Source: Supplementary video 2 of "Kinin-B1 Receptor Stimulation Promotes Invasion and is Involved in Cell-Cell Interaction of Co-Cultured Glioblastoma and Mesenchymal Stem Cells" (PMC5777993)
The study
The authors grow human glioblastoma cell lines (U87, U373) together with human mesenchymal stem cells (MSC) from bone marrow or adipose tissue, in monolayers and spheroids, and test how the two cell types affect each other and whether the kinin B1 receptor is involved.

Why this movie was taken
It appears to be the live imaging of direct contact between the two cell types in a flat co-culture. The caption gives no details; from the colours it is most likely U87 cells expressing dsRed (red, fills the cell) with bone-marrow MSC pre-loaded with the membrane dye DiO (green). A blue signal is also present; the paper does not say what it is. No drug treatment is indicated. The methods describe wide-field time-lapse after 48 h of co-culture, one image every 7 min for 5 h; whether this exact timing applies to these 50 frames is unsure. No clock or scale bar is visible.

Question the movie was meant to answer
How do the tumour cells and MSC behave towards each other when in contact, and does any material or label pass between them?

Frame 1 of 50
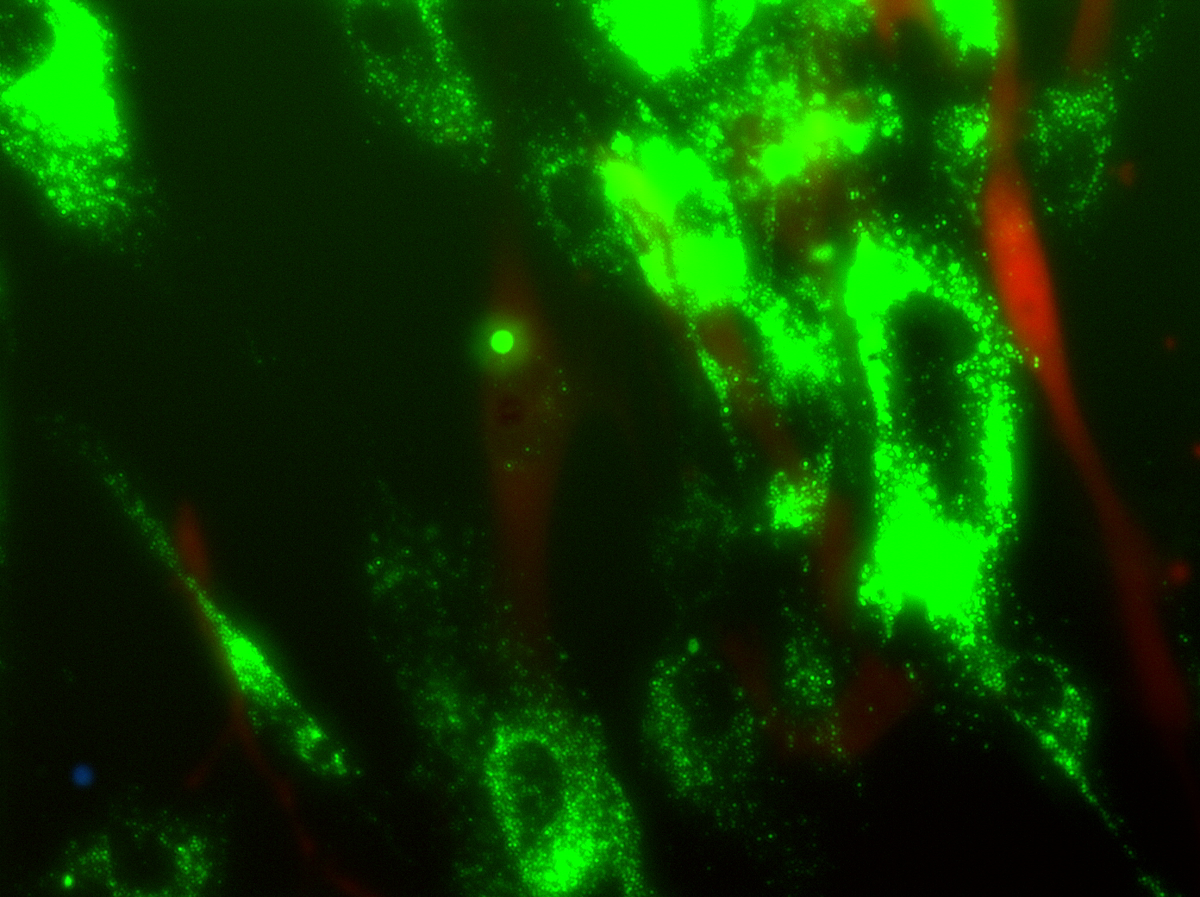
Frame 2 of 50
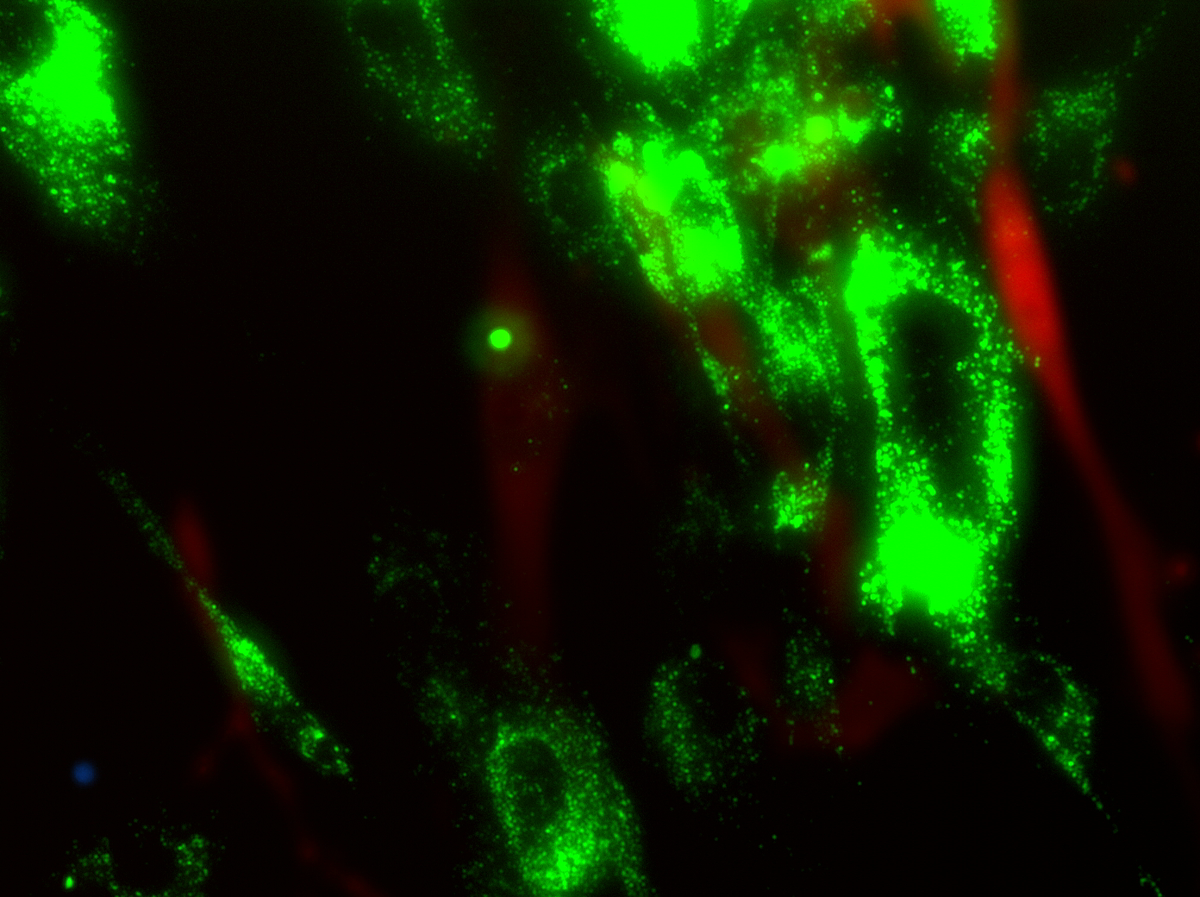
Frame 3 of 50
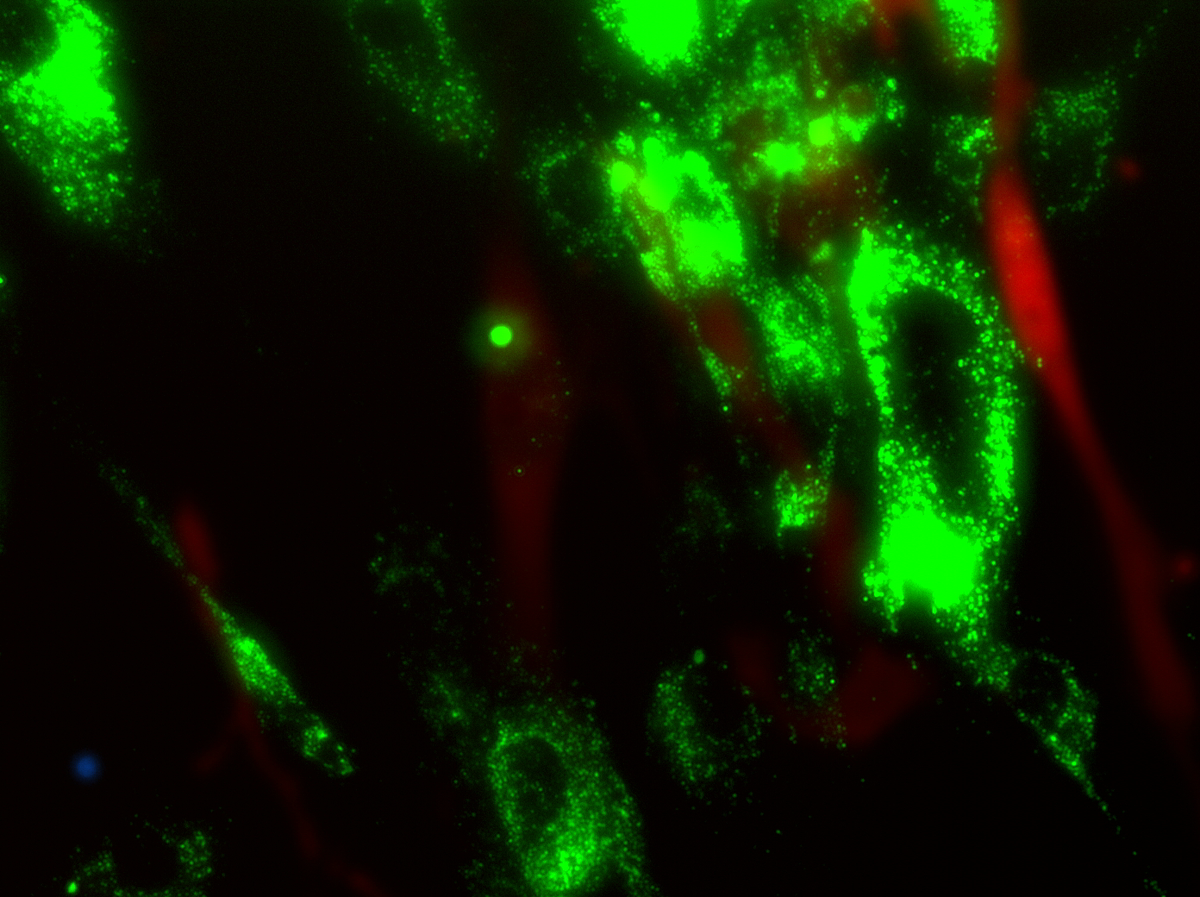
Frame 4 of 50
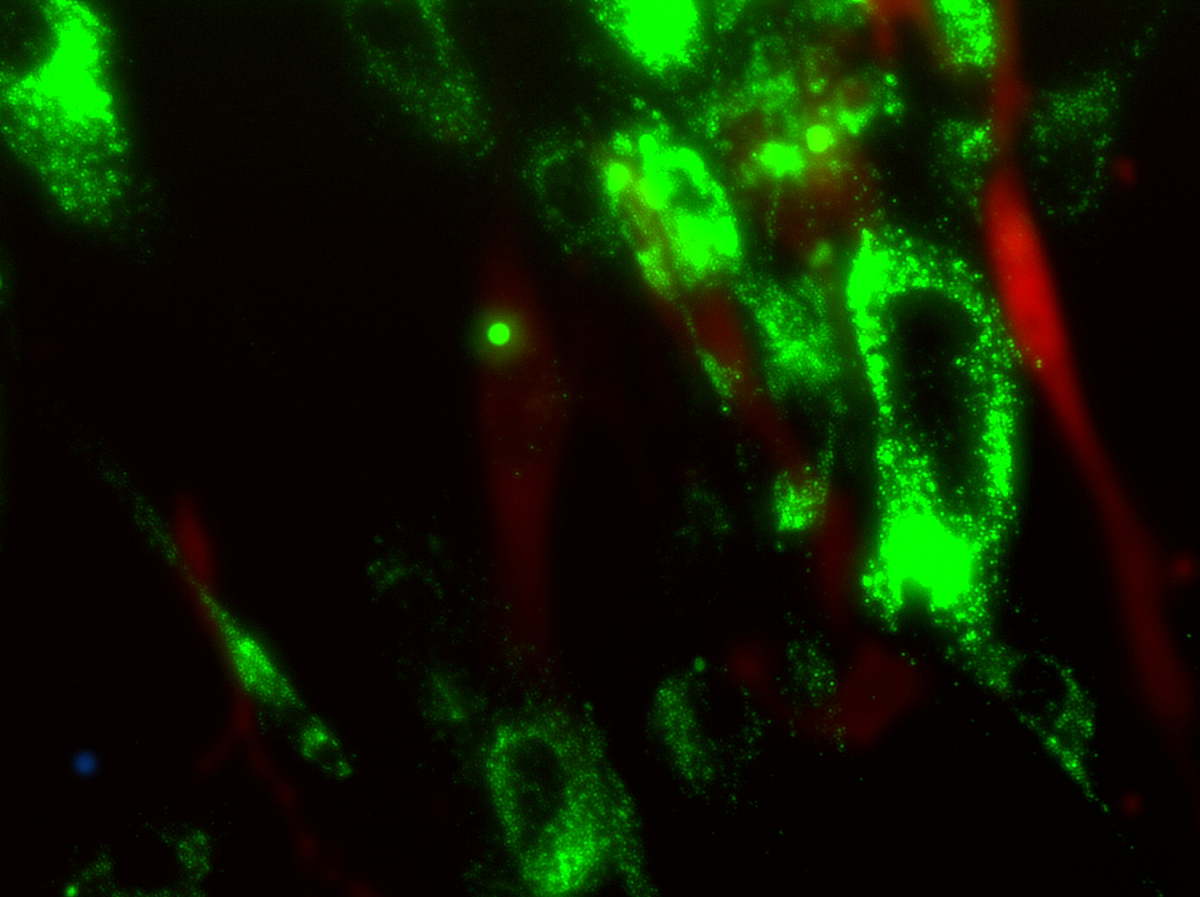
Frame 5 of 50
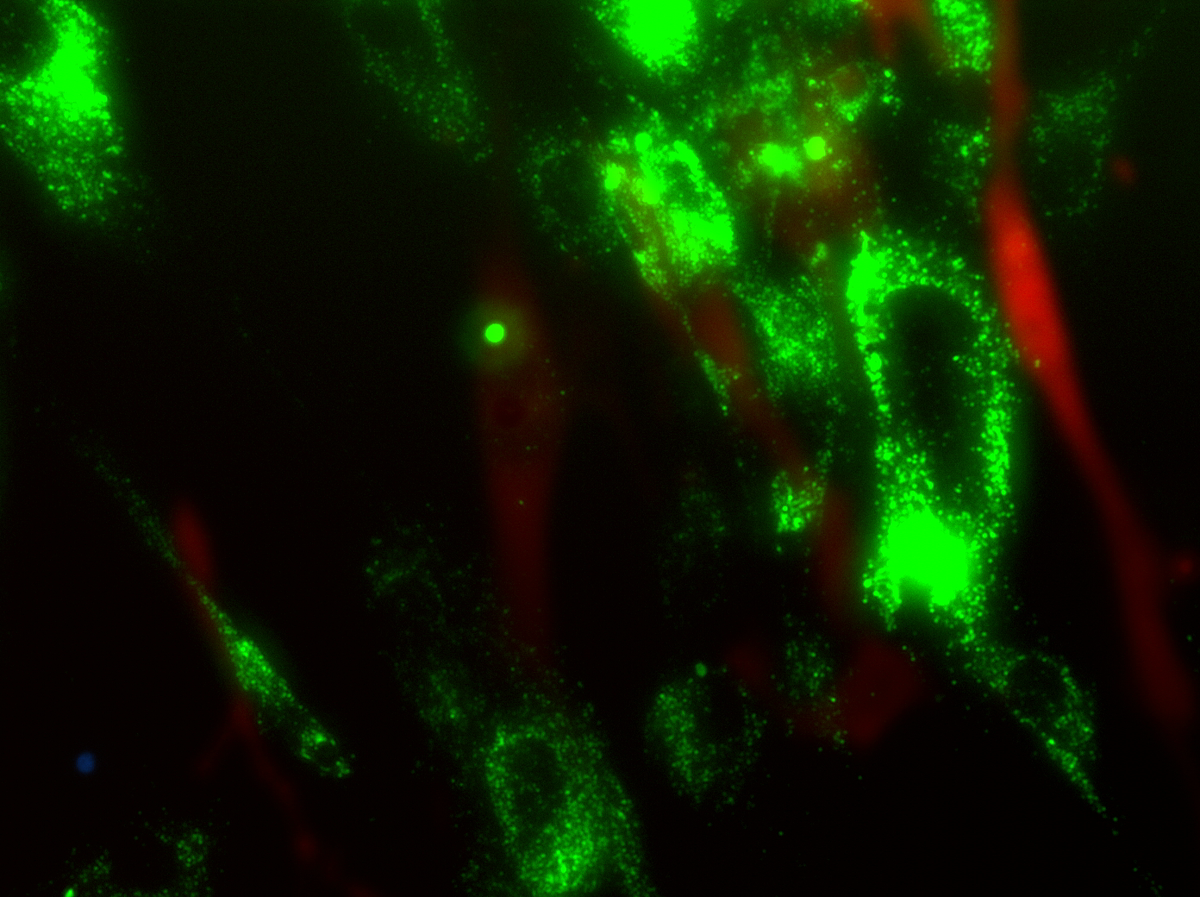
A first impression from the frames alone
A small dsRed-positive body travels persistently alongside the tumour cell and seems to speed up. Seen: a small round dsRed body beside the tumour cell's upper part is nearly still over the first few frames. It then moves steadily in the direction the tumour nucleus later takes, passes the cell body, and appears to cover ground faster from about frame 38 before leaving or nearing the edge. Another small dsRed body further down stays almost in place for much of the movie, so stage drift is unlikely. Inference: it could be a shed fragment or large extracellular vesicle carried on an unlabelled MSC or tumour process, a thin process tip, or material already inside a poorly labelled MSC. The notes do not mention it, and it is a candidate for dsRed moving off a tumour cell.

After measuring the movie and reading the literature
A small red tumour fragment creeps, then speeds
One small red fragment, probably shed by a tumour cell, sits still, then creeps and finally speeds past that cell while neighbouring objects begin to move the same way; it looks like debris carried by a cell, but the carrying cell was not seen.

The body is real: one compact red object, followed in 44 of 44 frames before it leaves at the right edge. It is almost still for seven frames, creeps at 5-6 pixels per frame for about thirty, then reaches 20-40 from frame 38. Six reference nuclei on the left stay nearly still, so this is not drift. Brightness is steady, two sharp frames show a granular clump, and none of twelve high-gain frames shows a neck to the tumour cell. A fragment already shed fits better than a process tip. How it arose was not seen.

The first reader's control needs correcting. The second red body stays put only until about frame 34, then moves 79 pixels by frame 45. The tumour nucleus and an upper nucleus speed up a little later (frames 42 and 44). The burst is therefore part of a local movement, one event in one field.

What carries the body is untested. The second body keeps within 4 pixels rms of a dim blue-green halo at the margin, which first suggested an undyed MSC. But the lower red lobe, tumour material, follows almost as well (8.9 pixels), so the halo may be part of that. The first body's steps match the tumour nucleus best (0.96), then the second body (0.87) and the halo (0.82), over only ten steps. It also travels 199 pixels while those two move 63-69, so it is not rigidly fixed to anything tracked. No cell outline reaching it was found. I put transport by some neighbouring cell at about 60%, and by an MSC in particular at about 20%. A hidden process, self-movement and convection remain.

Video 1 holds one loosely similar body: still for about 17 frames, then moving about 100 pixels to the edge of a red cell. Single-frame red specks are frequent in both movies (130 of 204 and 127 of 194 tracks), so loose tumour debris is common.

All six source figures and the searched text passages lack this observation; the supplement was not available. The nearest known case I opened is surface-bound beads carried toward the fibroblast nucleus; large detached tumour vesicles are also known. What remains new is a single example in this co-culture. A membrane label in the MSC with z-stacks would decide who carries it and whether it is taken up.

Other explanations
1. Cargo on an unlabelled thin process or nanotube, of MSC or tumour cell, about 15%. For: smooth track roughly parallel to the tumour cell. Against: no process seen, though an undyed one would be invisible.
2. Self-moving large vesicle (blebbisome-like), about 12%. For: persistent, faster than all tracked objects, onset first. Against: no blebbing seen at this frame rate and resolution; burst coincides with local movement.
3. Loose debris moved by convection, about 7%. For: red specks do float (130 of 204 linked tracks in the main movie and 127 of 194 in video 1 last one frame). Against: B1 is still for 7 frames and on one smooth path for 44.
4. Tip of a dsRed process, about 3%. Against: no neck in 12/12 frames.
5. Drift, switched identity or a longer frame interval, about 3%. Against: 6 left nuclei nearly still; body found in 44/44 frames; B2 goes from about 0 to 11 px/frame; nucleus (814,658) slowed meanwhile. Time stamps are absent, so a modest interval change cannot be tested.

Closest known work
Nearest opened: PMC5299216, beads bound to a fibroblast surface are carried toward the nucleus by retrograde actin flow. Same: a passive body moved across a cell. Differs: defined bead and visible carrier.
PMC9926842 (opened): human bone-marrow MSC make migrasomes, some cell-free. Differs: bodies come from the MSC, not from tumour cells.
PMC12540046 (opened): commentary on blebbisomes, detached motile vesicles about 10 um across. Differs: self-blebbing, not seen here.
PMC4484459 (opened, keyword passages only; size from abstract): large oncosomes of 1-10 um shed by prostate cancer cells. Differs: no such tracking in the passages returned.
Abstract only: PMC13696780 (oncosomes act on MSC), PMC8282675 (glioblastoma-astrocyte nanotubes), PMC5421945 (U87/U373 with MSC, invasion).
Left as new: only the single example in a U87/MSC co-culture; no new mechanism.

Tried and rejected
Patch registration for drift was inconsistent because cells move and dye fades, so left-hand nuclei were used. Faint red specks as fixed markers were too dim. The static spot at (1065,70) may be camera dust and was not used. The first nucleus tracking run returned nothing and was rewritten. The spot linker caught only parts of B1, so it serves only for short-lived specks. A video 1 track was lost after f24 and re-read from peaks. High-pass averages gave no carrier outline. Lower-lobe tracking fails at f47 and f50, so only f34-45 is used. A halo-specific carrier claim was dropped because the red lobe moves similarly.

